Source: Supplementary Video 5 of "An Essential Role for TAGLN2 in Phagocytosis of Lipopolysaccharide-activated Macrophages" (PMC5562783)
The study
The authors ask whether TAGLN2, a 22-kDa actin-binding protein, has a role in phagocytosis and actin dynamics in macrophages, using mouse primary macrophages with and without the TAGLN2 gene, and a transfected macrophage line for live imaging.

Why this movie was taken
To view TAGLN2 and actin together in live cells. RAW 264.7 mouse macrophage-like cells were co-transfected with TAGLN2-GFP (green) and red-tagged LifeAct, which labels F-actin (mCherry in the main text, RFP in the methods). Polystyrene beads, 4.5 µm across, coated with BSA and anti-BSA IgG, were added 5 min before imaging. Four panels: TAGLN2 top left, LifeAct top right, merged bottom left (overlap yellow), DIC with fluorescence overlaid bottom right. The panel labels are not on every frame. Confocal images are stated as every 20 s for 10 min; the file holds more distinct frames than that implies, so timing per frame is uncertain. No clock or scale bar is visible in the frames seen.

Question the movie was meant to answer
Where are TAGLN2 and F-actin in a macrophage meeting an IgG-coated bead, and how do their distributions compare over time?

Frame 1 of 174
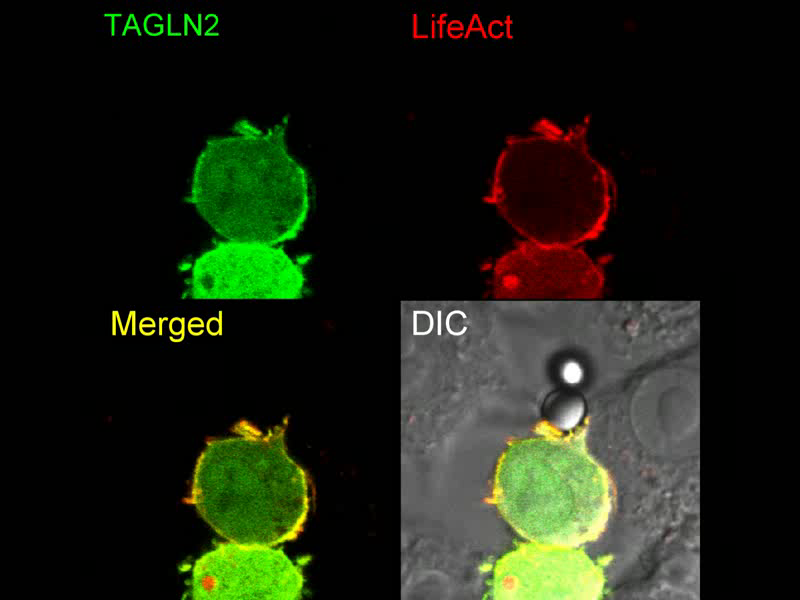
A macrophage is beginning to grip an IgG-coated bead. Its Fcγ receptors bind the IgG and, as known from other work, signal through Src-family kinases and Syk to drive actin assembly under the membrane. The actin pushes membrane up around the bead as a phagocytic cup, then normally clears from the base as the cup closes. TAGLN2 binds actin filaments and can stabilise or bundle them in vitro; the experiment asks whether it joins the filaments that build the cup, and when.

Here one bead sits on the cell's upper edge, with a second beyond it that does not touch the cell. The macrophage has already raised protrusions on either side of the contacting bead's base, but they reach only its lower part, so this is probably an early cup. LifeAct and TAGLN2 are both enriched in these protrusions, along the cortex and in small spikes away from the bead, so TAGLN2 already accompanies cortical F-actin generally. TAGLN2 also fills the cytoplasm, where LifeAct is weak, which suggests a large pool not bound to filaments.

The neighbouring cell has much stronger TAGLN2 signal throughout, probably from higher expression. It holds one LifeAct-bright, TAGLN2-poor body, whose identity is unclear.

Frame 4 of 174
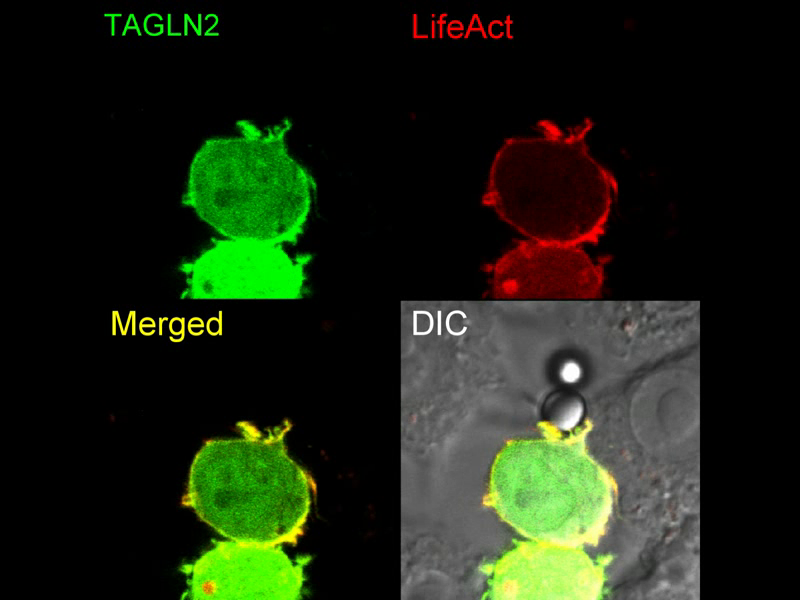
The macrophage is remodelling the actin-rich protrusions under the bead, but engulfment has not advanced: the bead sits where it did, and membrane still reaches only its lower part. The arm on one side has changed from a straight spike to a thicker, curled one, and the opposite protrusion has become more ragged. This probably reflects filament assembly and turnover as the membrane tests its hold on the IgG, though movement through the thin optical section could also change these outlines. LifeAct and TAGLN2 keep the same overall layout in both protrusions, so TAGLN2 seems to stay with this actin as it is reshaped.

Similar remodelling occurs away from the bead. A LifeAct-rich fold stands out along the flank with relatively little TAGLN2, the lower cortex is more jagged, and a side spike is blunter. This activity therefore cannot be attributed to the bead alone.

TAGLN2 signal rises throughout both cells together, more likely a detection or focus change than recruitment.

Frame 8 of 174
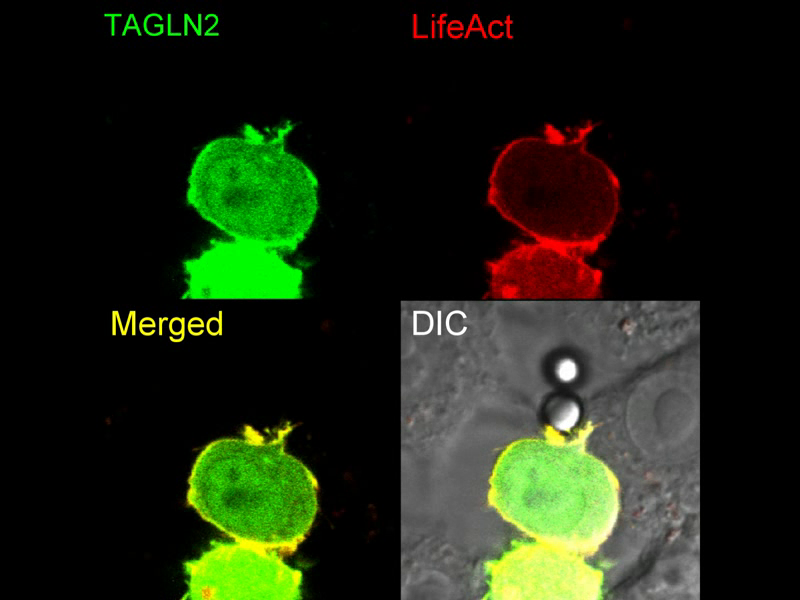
The macrophage is reorganising its cortex while engulfment stays stalled at the early cup, with membrane still covering only the bead's lower part. The arm on one side has drawn down into a compact, LifeAct-rich wedge with a broader base against the cell, while the opposite arm stays slender and frayed at its tip. Branched actin may be filling in one side of the cup faster than the other, although the bead's altered outline suggests a small focus shift that could contribute.

Away from the bead, the cell body has rounded at its shoulder and bulged along the opposite flank. The flank fold has flattened into a thickened cortical patch, and the side spike has shrunk into the cortex, probably as ruffles and spikes were resorbed. TAGLN2 now accompanies LifeAct in the flank patch and still does in both arms, so its distribution follows these rearrangements without clearly favouring the cup. LifeAct brightens across both cells at once, so this rise is not evidence of local polymerisation.

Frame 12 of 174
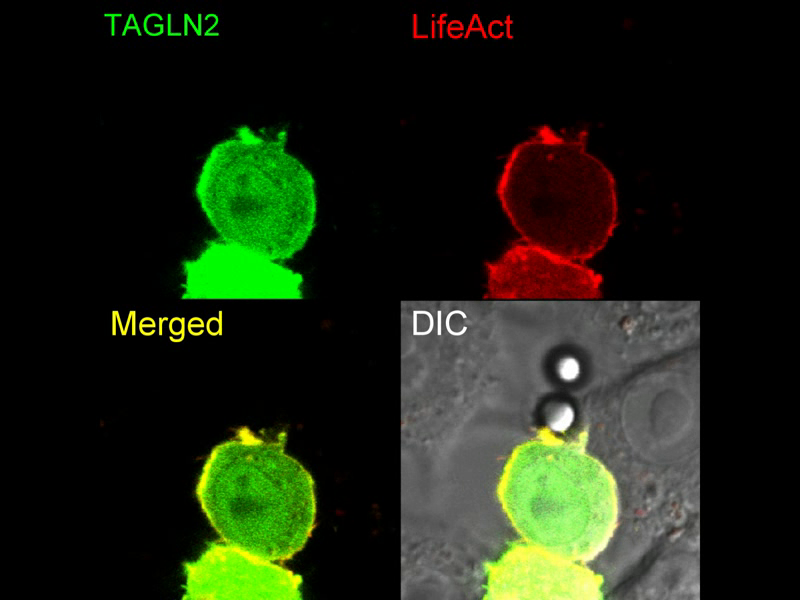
The macrophage is moving its cortical actin to new sites while the cup stays shallow. On the flank nearest the wedge-shaped arm, LifeAct builds into a broad band and TAGLN2 thickens with it. On the opposite flank, the earlier patch thins to an ordinary cortex and TAGLN2 fades too. This paired gain and loss suggests that TAGLN2 follows the cortical filaments as they turn over, away from the bead as well as beside it.

The slender arm has lost its outward-splayed tip and become a short, broken stub, while the wedge persists. The bead has shifted slightly toward the wedge and cell body, perhaps pulled as the arm retracts, but most of it remains uncovered. A small LifeAct spot, with some TAGLN2, appears just beneath the cup; it could be an actin-coated vesicle or a membrane fold.

The cell body lengthens toward its neighbour as the ragged actin at their contact is lost. The neighbour's LifeAct-bright body also disappears, so a focus shift may contribute to these changes.

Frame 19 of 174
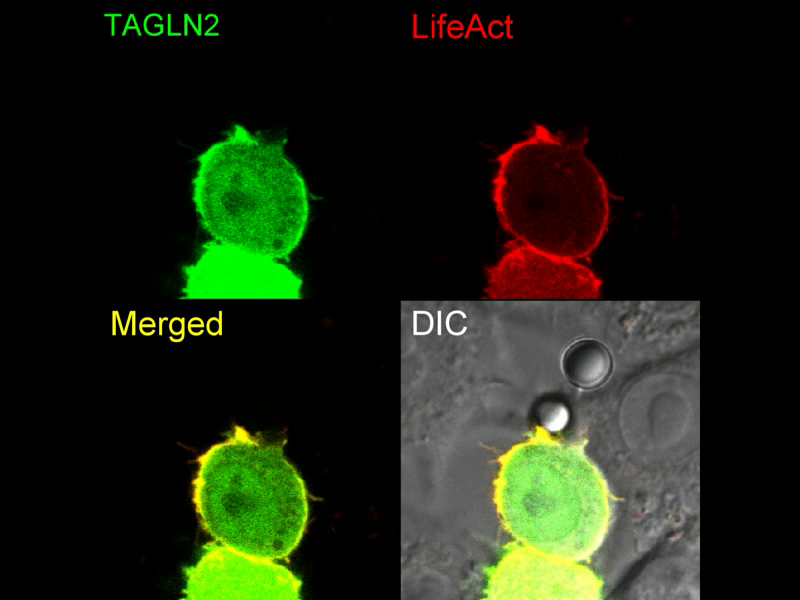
The macrophage is converting the flank beside the wedge-shaped arm from a smooth cortical band into a ragged, spiky edge, while the cup still covers only the bead's base. LifeAct there breaks into knobs and thin spikes, and a hooked spike then appears on the opposite flank. These are probably ruffles and filopodia, which macrophages use to probe their surroundings. TAGLN2 follows the knobs closely but is weaker relative to LifeAct in the thinnest spikes, perhaps because it binds their filaments less or because its cytoplasmic pool is small there.

At the bead, the wedge sharpens into a peak rich in both proteins, while the opposite arm dims to a faint membrane fold. The cup therefore becomes more lopsided, and the bead shifts slightly farther toward the wedge. The spot beneath the cup is replaced by fainter LifeAct spots nearer the opposite arm, still without an internalised bead.

The second bead moves away and changes focus much more than the held bead, consistent with it being unattached.

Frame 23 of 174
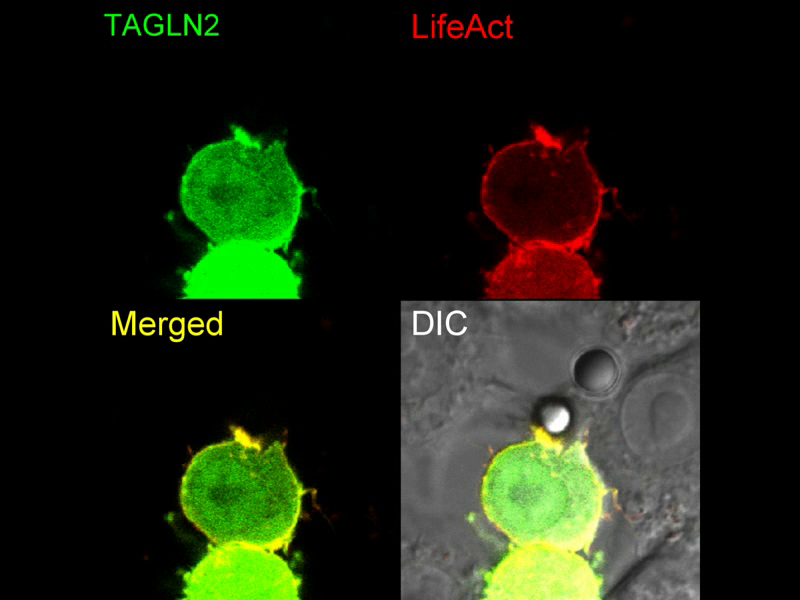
The macrophage is now concentrating its actin at the bead while the flank beside the wedge quiets. The wedge spreads into a thick, slanting band under the bead's base, and the surface dips into a notch between this band and the opposite arm, which regains a cytoplasm-filled shoulder. The cup base is probably starting to deepen, though most of the bead remains exposed. TAGLN2 matches LifeAct closely in the band. More LifeAct spots with some TAGLN2 gather beneath it, perhaps membrane folds or actin-coated vesicles.

The flank loses its knobs, first gradually, then thins to a smooth cortex as the cell bulges outward there, probably because its ruffles are resorbed; TAGLN2 falls with LifeAct. The opposite spike lengthens, then bends, and LifeAct thickens near the contact with the neighbour. The abrupt final change may partly be a focus shift.

TAGLN2-rich, LifeAct-poor projections appear beside that contact. They probably belong to the neighbour, whose high TAGLN2 expression could explain the imbalance.

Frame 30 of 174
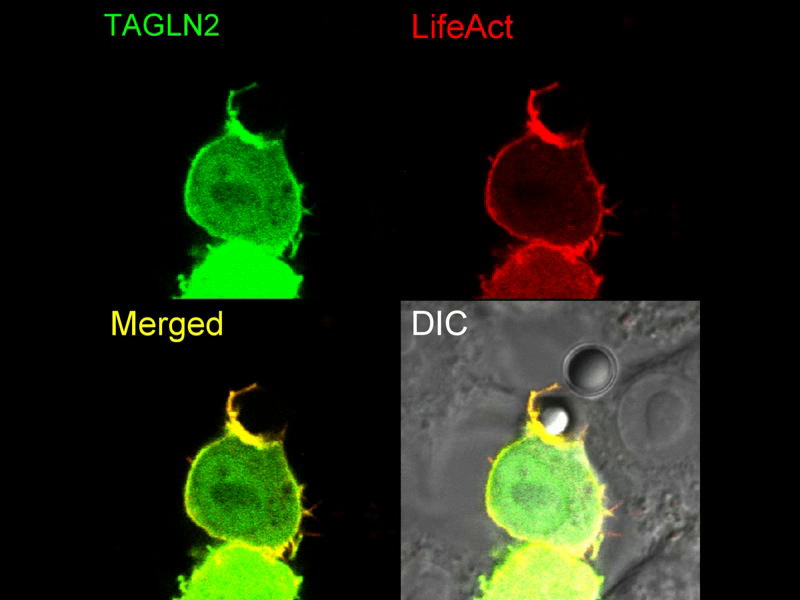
The macrophage now breaks out of its stalled early cup and extends membrane along one side of the bead. A thin arm rises from the actin-rich band, with its tip bent over the bead's far side, then thickens and joins a smooth, concave band beneath it. The bead barely moves, so membrane is advancing around it rather than pulling it in. Actin assembly guided by IgG-bound Fcγ receptors probably drives this advance. Because the arm's full length appears almost at once, part of a membrane sheet may instead have entered the optical section. The opposite arm stays short, so the cup is lopsided and open.

TAGLN2 lines the arm and base along with LifeAct, placing it in the advancing cup. LifeAct is relatively stronger toward the tip, so TAGLN2 may be sparser on the newest filaments, or simply limited by little cytoplasm.

The spots beneath the cup fade as the band smooths, favouring membrane folds over vesicles. Away from the bead, the long flank spike gives way to shorter ones.

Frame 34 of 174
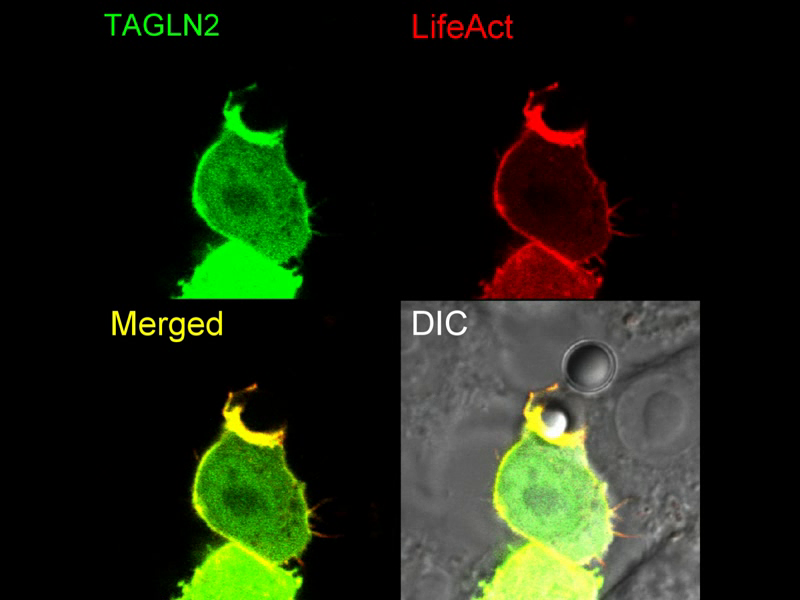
The macrophage is now building its cup across the whole base of the bead. The actin band, concentrated under the wedge side, first lengthens and then thickens into a continuous crescent that reaches the opposite rim, where the faint arm becomes a dense, short lip. The tall arm broadens in its lower half but its bent tip advances little, so the cell is probably reinforcing membrane already in contact with IgG. The bead barely moves and F-actin has not cleared from the base, so the cup remains open.

TAGLN2 fills the crescent as LifeAct does, and both are now stronger there than along most of the cortex. This supports enrichment at the cup, which the earlier frames did not clearly show. The thin tip and outermost lip remain relatively LifeAct-rich.

The cell body narrows toward the cup and bulges along its neighbour, replacing the ragged actin at that contact with a smoother edge. Its flank spikes remain LifeAct-rich with weak TAGLN2.

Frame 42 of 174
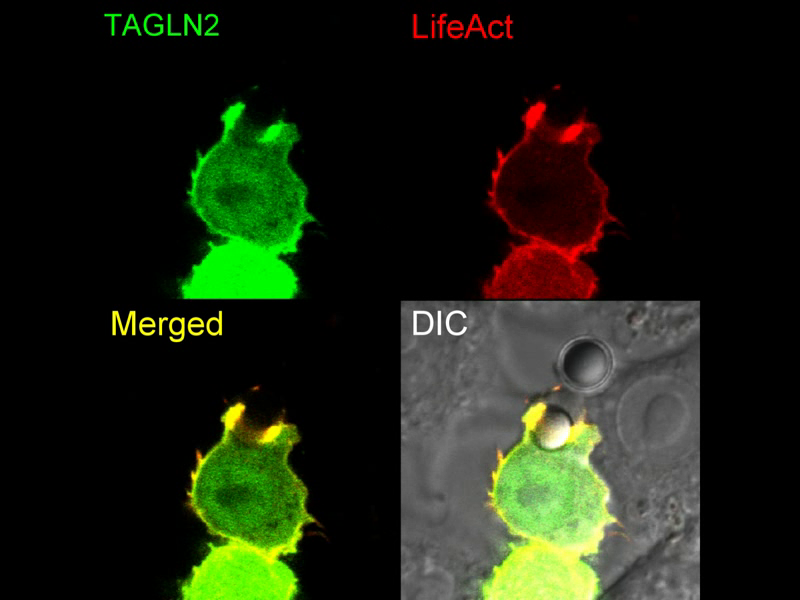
The macrophage now opens the actin floor of its cup as the bead moves inward. The crescent first thins where it meets the tall arm, then opens into a gap, leaving dense LifeAct patches on either side of the bead. Over the interval the bead moves about 1.4 µm deeper, nearly a third of its diameter, and lodges between the patches. In RAW 264.7 and primary macrophages, PI3K helps switch off Rac and Cdc42 so that actin clears from the cup base under 8.3-µm IgG beads, but not before 1.6-µm beads seal (PMC4634337); something similar may be happening under this 4.5-µm bead. However, the bead's appearance changes too and a faint LifeAct haze now overlies it, so a focus shift could exaggerate the gap.

TAGLN2 leaves the base with LifeAct and stays dense in both patches, suggesting that it follows the filaments rather than marking the cup membrane. The tall arm's thin tip breaks into faint remnants, and a cytoplasm-filled shoulder forms outside the opposite patch, so closure is not visible.

The cell body shortens and spikes return on the wedge-side flank. TAGLN2-excluding spots, probably vacuoles, become conspicuous near the neighbour, then fade.

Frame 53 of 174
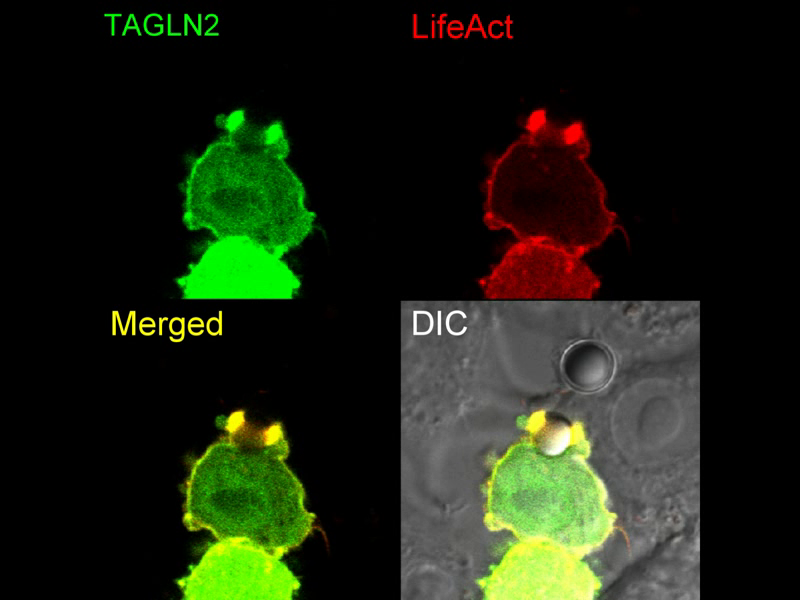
The macrophage is settling the bead deeper into its cup, with F-actin concentrated at the sides instead of under the base. The two LifeAct patches become compact and more evenly opposed, now just above the bead's midline; in cross-section they are probably two cuts through one actin ring. The base stays clear as the bead sinks, which favours real actin clearance over a focus shift. TAGLN2 remains dense in both patches and low at the base, matching LifeAct. Membrane still does not cover the bead's top.

Along the wedge-side flank, spikes give way abruptly to smooth, rounded bulges, which then shrink to a few knobs. These look like blebs: cytoplasm pushed out by internal pressure where the membrane loosens from the cortex, then usually withdrawn as actin reassembles and contracts. A later one beside the wedge-side patch is TAGLN2-filled but LifeAct-poor, supporting a soluble TAGLN2 pool. A thin, LifeAct-rich spike on the opposite flank persists with little TAGLN2.

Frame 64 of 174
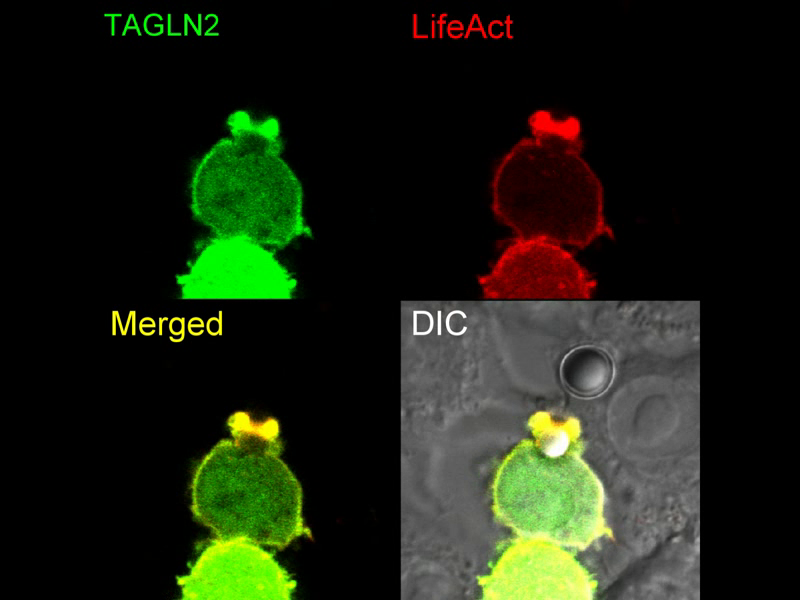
The macrophage is now drawing its actin ring together over the outer part of the bead, the strongest sign so far that the cup is closing. The two dense patches move steadily toward each other, from about 5.7 to 4 µm apart, while LifeAct between them builds throughout the interval into a dense bridge and the base stays clear. The bead barely shifts, so the cup rim is probably advancing and narrowing around it. In other macrophages taking up antibody-coated particles, Arp2/3-driven actin squeezes the target in a ring and myosin II adds force late, at closure (PMC8585483); neither is labelled here. A tilted ring crossing the section could look similar, so sealing is not shown.

TAGLN2 stays dense in both patches and rises in the bridge, but for equally bright LifeAct it is only about two thirds as strong there as around the patches, as on the earlier arm tip.

The bleb beside the wedge-side patch swells, gains a faint LifeAct rim, then shrinks away, fitting cortex reassembly and retraction. The cell body becomes narrower and rounder as flank knobs disappear and the opposite spike shortens, suggesting wider cortical tightening, though a focus shift may contribute.

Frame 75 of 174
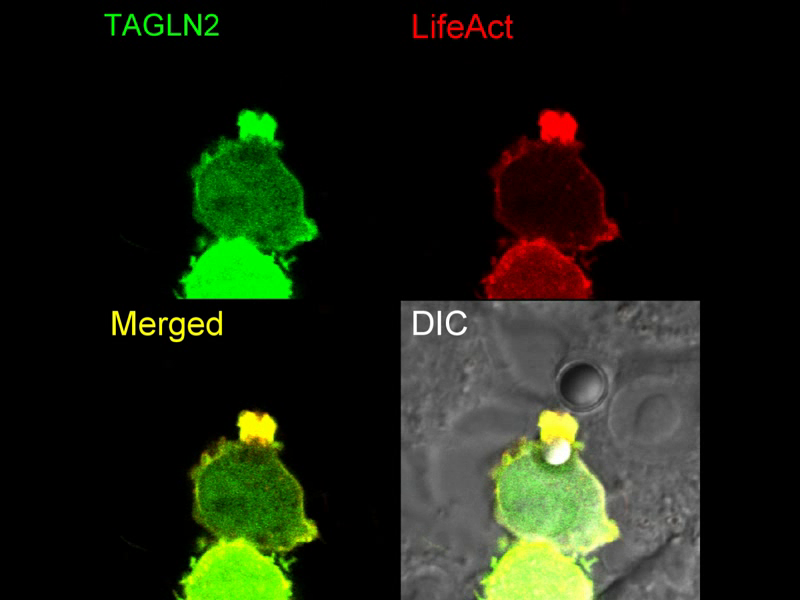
The macrophage is closing its cup over the bead while drawing the bead inward. The two patches move steadily together and merge into a compact cap with only a shallow notch at its outer edge, and the cap narrows from about 6 to under 5 µm. The bead moves about 1.1 µm, a quarter of its diameter, deeper into the cell. The TAGLN2-poor space under the cap persists, so the section still cuts the bead and the narrowing favours a constricting actin ring over a tilted one, probably driven by actin assembly and perhaps myosin contraction. Membrane sealing cannot be seen here. The second bead also moves toward the cell, by nearly 2 µm, whether by drift or through a link to the cap.

TAGLN2 converges with LifeAct and now largely fills the bridge where it was weak, although LifeAct became continuous across it first. TAGLN2 may load onto the filaments after they form, or simply be carried in as the patches merge. The edge facing the bead remains relatively LifeAct-rich, but the very bright signal limits comparison.

Elsewhere, the opposite spike gives way to a broad, cytoplasm-filled protrusion, whose tip later gains both proteins, probably as a cortex or ruffle builds there. The wedge-side flank stays smooth, then breaks into knobs late in the interval, so the cortical tightening suggested earlier was not sustained.

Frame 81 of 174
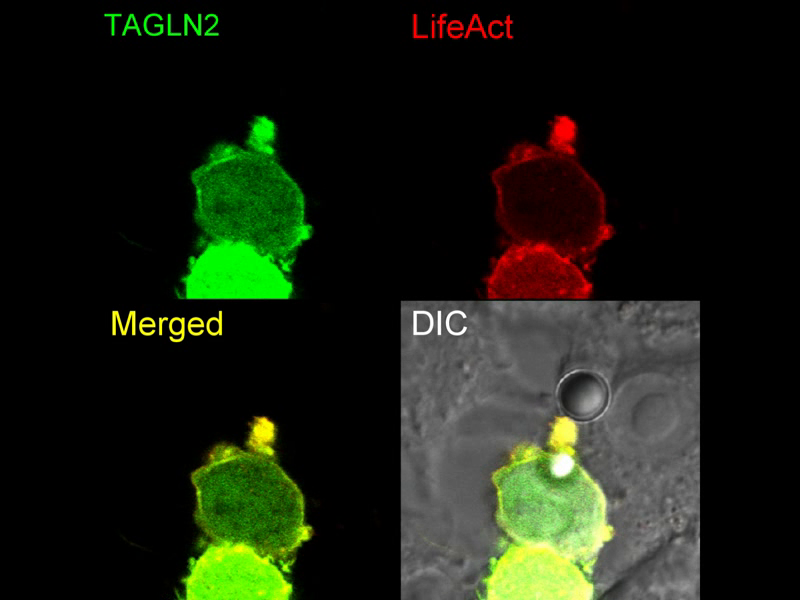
The macrophage rapidly draws the bead into its body and begins to dismantle the actin cap. The bead moves about 1.6 µm inward, more than a third of its diameter and faster than at any earlier stage, while the cap loses its notch and narrows into a column. Late in the interval the column abruptly thins and dims into a knobbly stalk. Both proteins fall there while the rest of the cell changes little, consistent with filament turnover after constriction, with TAGLN2 leaving alongside F-actin. The second bead advances a similar distance toward the column's tip, so the column may link the two, though nothing here shows a pull.

A thin cortex marked by both proteins now crosses between the bead and the stalk, so the bead's visible centre lies inside the cell outline. This favours internalisation, but sealing remains unproven: the TAGLN2-poor space around the bead has filled in, so the optical section probably no longer cuts through the bead's widest part. That change may exaggerate the narrowing of the column.

On the wedge-side flank, the knobs merge into a soft fold outside a sharp cortical line, probably a bleb or ruffle. The opposite protrusion retracts to a small knob.

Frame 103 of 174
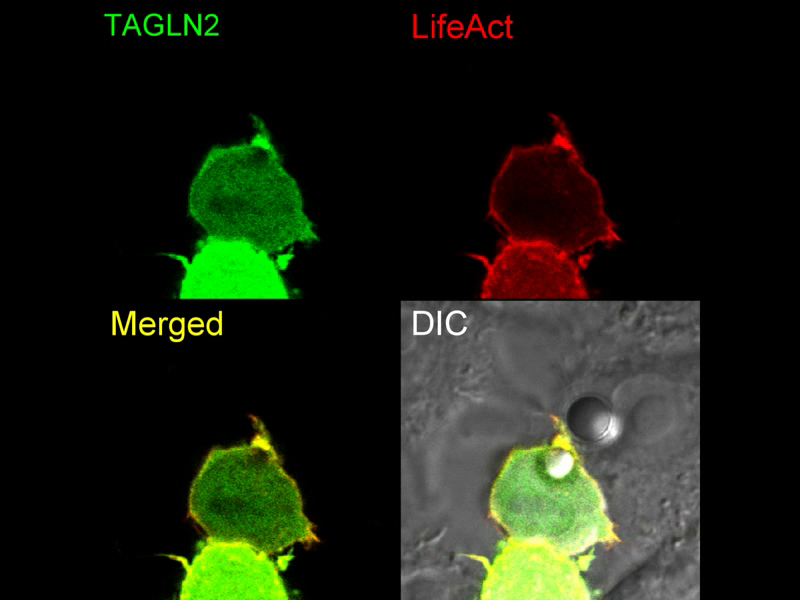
The macrophage dismantles most of the actin stalk over the bead, then keeps or rebuilds a small patch at its base. LifeAct and TAGLN2 fade together, leaving faint fragments, before a compact patch rich in both returns and grows a thin, relatively LifeAct-rich tail. TAGLN2 therefore follows this actin through loss and reappearance. However, the patch returns just as a small TAGLN2-poor space reappears beneath it, so the section may be moving back toward the bead and the apparent loss and rebuilding could be partly a focus change. The bead has stopped moving inward and stays just inside the outline, with no distinct LifeAct coat on its inner side. This fits a phagosome that has shed its actin, but sealing is still not shown.

The second bead continues its approach, about 3 µm in this interval, fastest at first and then slowing, with the stalk's tip beside it. The macrophage may be reeling it in, so my earlier reading that it is unattached is less secure; drift remains possible.

The wedge-side fold breaks into small blebs, then flattens into smooth cortex, while the opposite knob sprouts spikes. The neighbour extends a thin projection containing both proteins.

